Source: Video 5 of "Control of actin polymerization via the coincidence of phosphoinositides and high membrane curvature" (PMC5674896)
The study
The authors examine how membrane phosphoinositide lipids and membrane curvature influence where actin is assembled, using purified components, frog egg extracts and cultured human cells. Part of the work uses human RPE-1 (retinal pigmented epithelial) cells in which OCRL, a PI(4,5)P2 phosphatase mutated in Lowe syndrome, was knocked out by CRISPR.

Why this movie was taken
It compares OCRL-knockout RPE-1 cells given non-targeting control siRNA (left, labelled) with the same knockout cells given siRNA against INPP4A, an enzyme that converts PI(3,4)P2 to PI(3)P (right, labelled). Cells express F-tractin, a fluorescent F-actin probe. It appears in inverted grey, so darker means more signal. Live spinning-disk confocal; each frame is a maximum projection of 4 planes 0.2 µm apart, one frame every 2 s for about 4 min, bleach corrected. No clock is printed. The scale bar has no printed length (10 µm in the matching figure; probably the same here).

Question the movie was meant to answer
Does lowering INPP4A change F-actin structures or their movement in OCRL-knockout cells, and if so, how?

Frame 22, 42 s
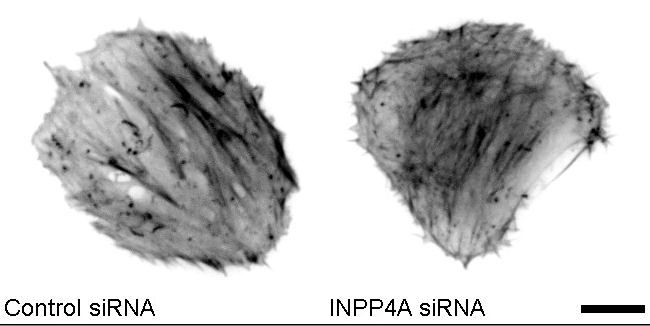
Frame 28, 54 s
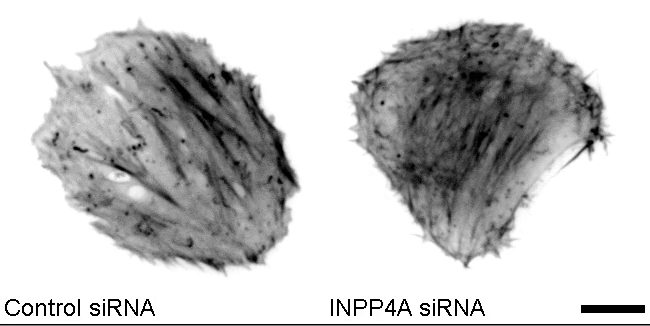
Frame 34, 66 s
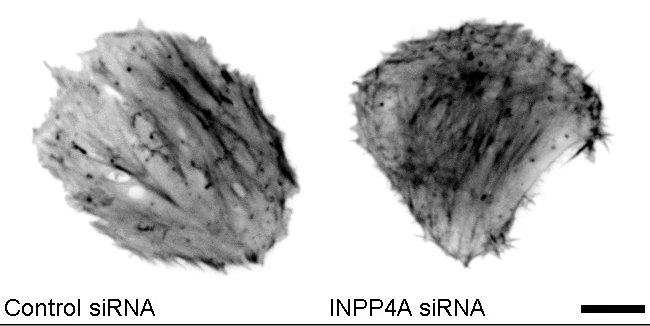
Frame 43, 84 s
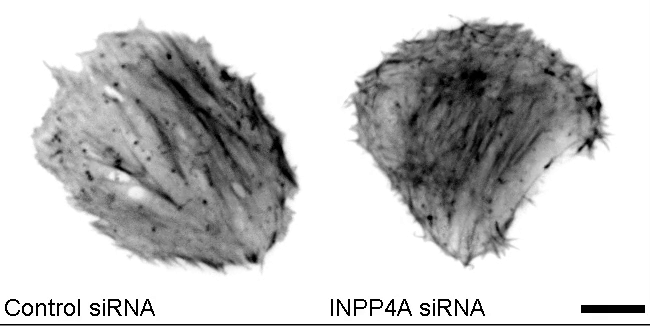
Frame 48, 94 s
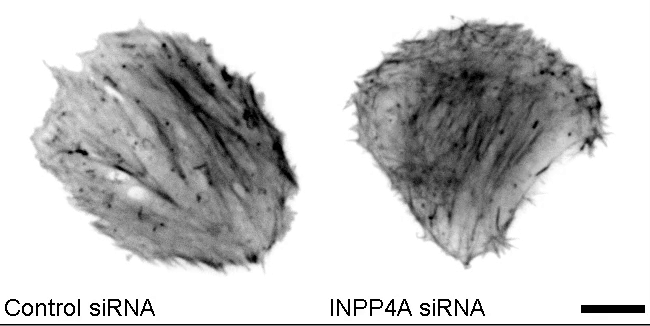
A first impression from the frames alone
Successive comets in one lamella get slower and leave longer-lived tails. Seen, using the speeds in the notes: a straight rod crosses this zone at about 0.5-0.6 µm/s at 42-46 s and fades within about 8 s. A rod at 90-104 s grows at about 0.3 µm/s and fades slowly. The 150-206 s comet advances at 0.15-0.2 µm/s, and parts of its bent trail still seem faintly visible around 224-234 s. Over the same period two slow bundles (about 0.2 µm/s) form at this margin and the initially smooth edge becomes spiky. Inference: the zone itself may be changing, for example less free actin monomer or cofilin activity, rising tension, or stabilisation by tropomyosin or crosslinkers, so slowness need not be a fixed effect of INPP4A loss. Only three comets define the trend, and a faint fast tail elsewhere in the cell at 128-136 s argues against a whole-cell slowdown.

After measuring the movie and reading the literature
Some actin tails near one cell edge linger
In one cell lacking OCRL and treated to lower INPP4A, three actin comets near one edge left tails that mostly lasted 20-30 s, against about 6 s for an earlier fast comet, but the comets did not slow step by step and the cause is unknown.

First the limits. The deciding test, hand-verified comets sorted by edge distance in many cells, was not done, no regulator of actin turnover was imaged, and the finding rests on 4 comets in 1 cell.

In OCRL-knockout cells vesicles rocket on actin comets. The reader saw successive comets in one thin lamella become slower with longer-lived tails and asked whether the lamella was changing.

The tails are real. One comet at 42-48 s runs at about 0.6 µm/s and its tail halves in 6 s. The 3 later comets move at 0.14-0.20 µm/s, with tails halving in 30, 28 and 22 s, and 12 s on the last comet's second leg. Steady slowing is not confirmed: there is one fast comet, then three similar slow ones, and persistence peaks in the middle. The edge does not become lastingly rougher by an outline measure.

Among 25 objects in the zone, half-life follows distance from the edge (rho -0.60) and also time (0.47), each surviving allowance for the other. Among only the 9 clearly moving ones nothing is significant. Slow objects existed early and fast-fading ones late. The whole cell shows no slowing, though the tracker broke up the one fast comet, so this is weak for fast comets.

Tails last longer nearer the edge in 3 of 5 OCRL-null cells, as a trend in a fourth, and not in the fifth. Several results speak against a general edge rule. Long tracks with lasting tails are 4 of 12 in this cell but 0 of 48 in the control-siRNA cell, and in Video 3 three of six such tracks lie deep inside. Control RPE cells, which hardly make comets, gave 5 slow, long-lived objects, 4 of them near the edge, and some edge tracks were bundles, so ordinary marginal actin may contribute. The link between slowness and tail lifetime is largely the time a head takes to pass.

Position is still my preferred explanation, at about 0.45; a true local change (0.25) and chance differences in comet density (0.2) are not excluded. Whether INPP4A matters cannot be told from one cell. Denser networks resist ADF/cofilin in vitro (PMC6417862), which could apply, but this is inference.

The paper reports fewer comets and unchanged mean speed, distance and duration. Figure 7F draws the marginal rod without comment, and the tracking erodes the cell outline. What remains new is small: tail half-lives near the edge in a few cells.

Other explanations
1. The zone changed around 78 s, with or without position: about 0.25. For: partial rho 0.47, rise within both distance strata; per-pixel share with half-life >= 16 s 5-26% before 78 s, 33-48% after (pixels not independent). Against: fast-fading objects continue late; 9 moving zone objects show no significant trend; in the whole cell half-life falls slightly with time (rho -0.26, p = 0.045). 
2. Differences between comets sampled by chance, e.g. denser tails lasting longer: about 0.2. For: B and C peaks mostly 100-160 against 25-55 for A; half-life rises weakly with brightness (rho 0.19-0.21); denser networks last longer in vitro (PMC6417862). Against: B2 is dimmer in its longest-lived part (60-80) yet lasts up to 120 s. 
3. Slow comets having longer-lived tails: raw speed vs half-life negative in 5 of 5 cells, significant in 4 (this cell p = 0.09), but lost or reversed after subtracting a 0.8 µm head dwell (may overcorrect). Mostly geometry; does not explain 20-30 s tails. 
4. Phototoxicity or global monomer loss: about 0.04. No cell-wide slowing detected, within the tracker limit for fast comets. 
5. Bleach correction, focus, scaling: about 0.04; zone background shows no drift. 
6. A fixed INPP4A effect on tails: not testable with one cell. The cell's median half-life is longer than control siRNA (10 vs 6 s) but equals V3 KO without INPP4A siRNA (10 s), so n = 1 each decides nothing; the paper reports no difference in mean speed or duration.

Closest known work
Nearest: PMC5674896 (source, opened), same cell and comet class, mean speed unchanged; it lacks tail lifetime and position. Left as new: tail half-lives by distance from edge, in a handful of cells. 
PMC6417862 (opened): reconstituted networks; denser and wider ones last longer through local ADF/cofilin depletion; same principle, no cells. 
PMC4358339 (opened): comets on SNX9-positive vesicles in OCRL-deficient fibroblasts; no tail lifetime by position in passages read. 
PMC10152149 (opened): bead comets slow as monomer is used up, over hours; differs in scale. 
PMC5893873 (opened): Listeria comets become slower and thin with parallel filaments in palladin mutants; bacteria, no edge effect. 
PMC7682986 (abstract only): vinculin bundles Arp2/3 networks in vitro.

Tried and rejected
Progressive slowing. A direct speed-lifetime law (lost with head-dwell correction). Lasting increase in edge spikiness. Pixel-level zone change, set aside because pixels of one comet are not independent. Whole-cell slowing not found, with the tracker limit stated. Claim that the edge effect is general or independent of INPP4A: withdrawn, because long-lived long tracks were 0 of 48 in control siRNA and V4 has no gradient. First multi-movie run gave no output, redone. Not run: many-cell kymographs of hand-verified comets split by distance, density-matched comparison, and co-imaging of cofilin, tropomyosin or myosin (not possible from these movies).

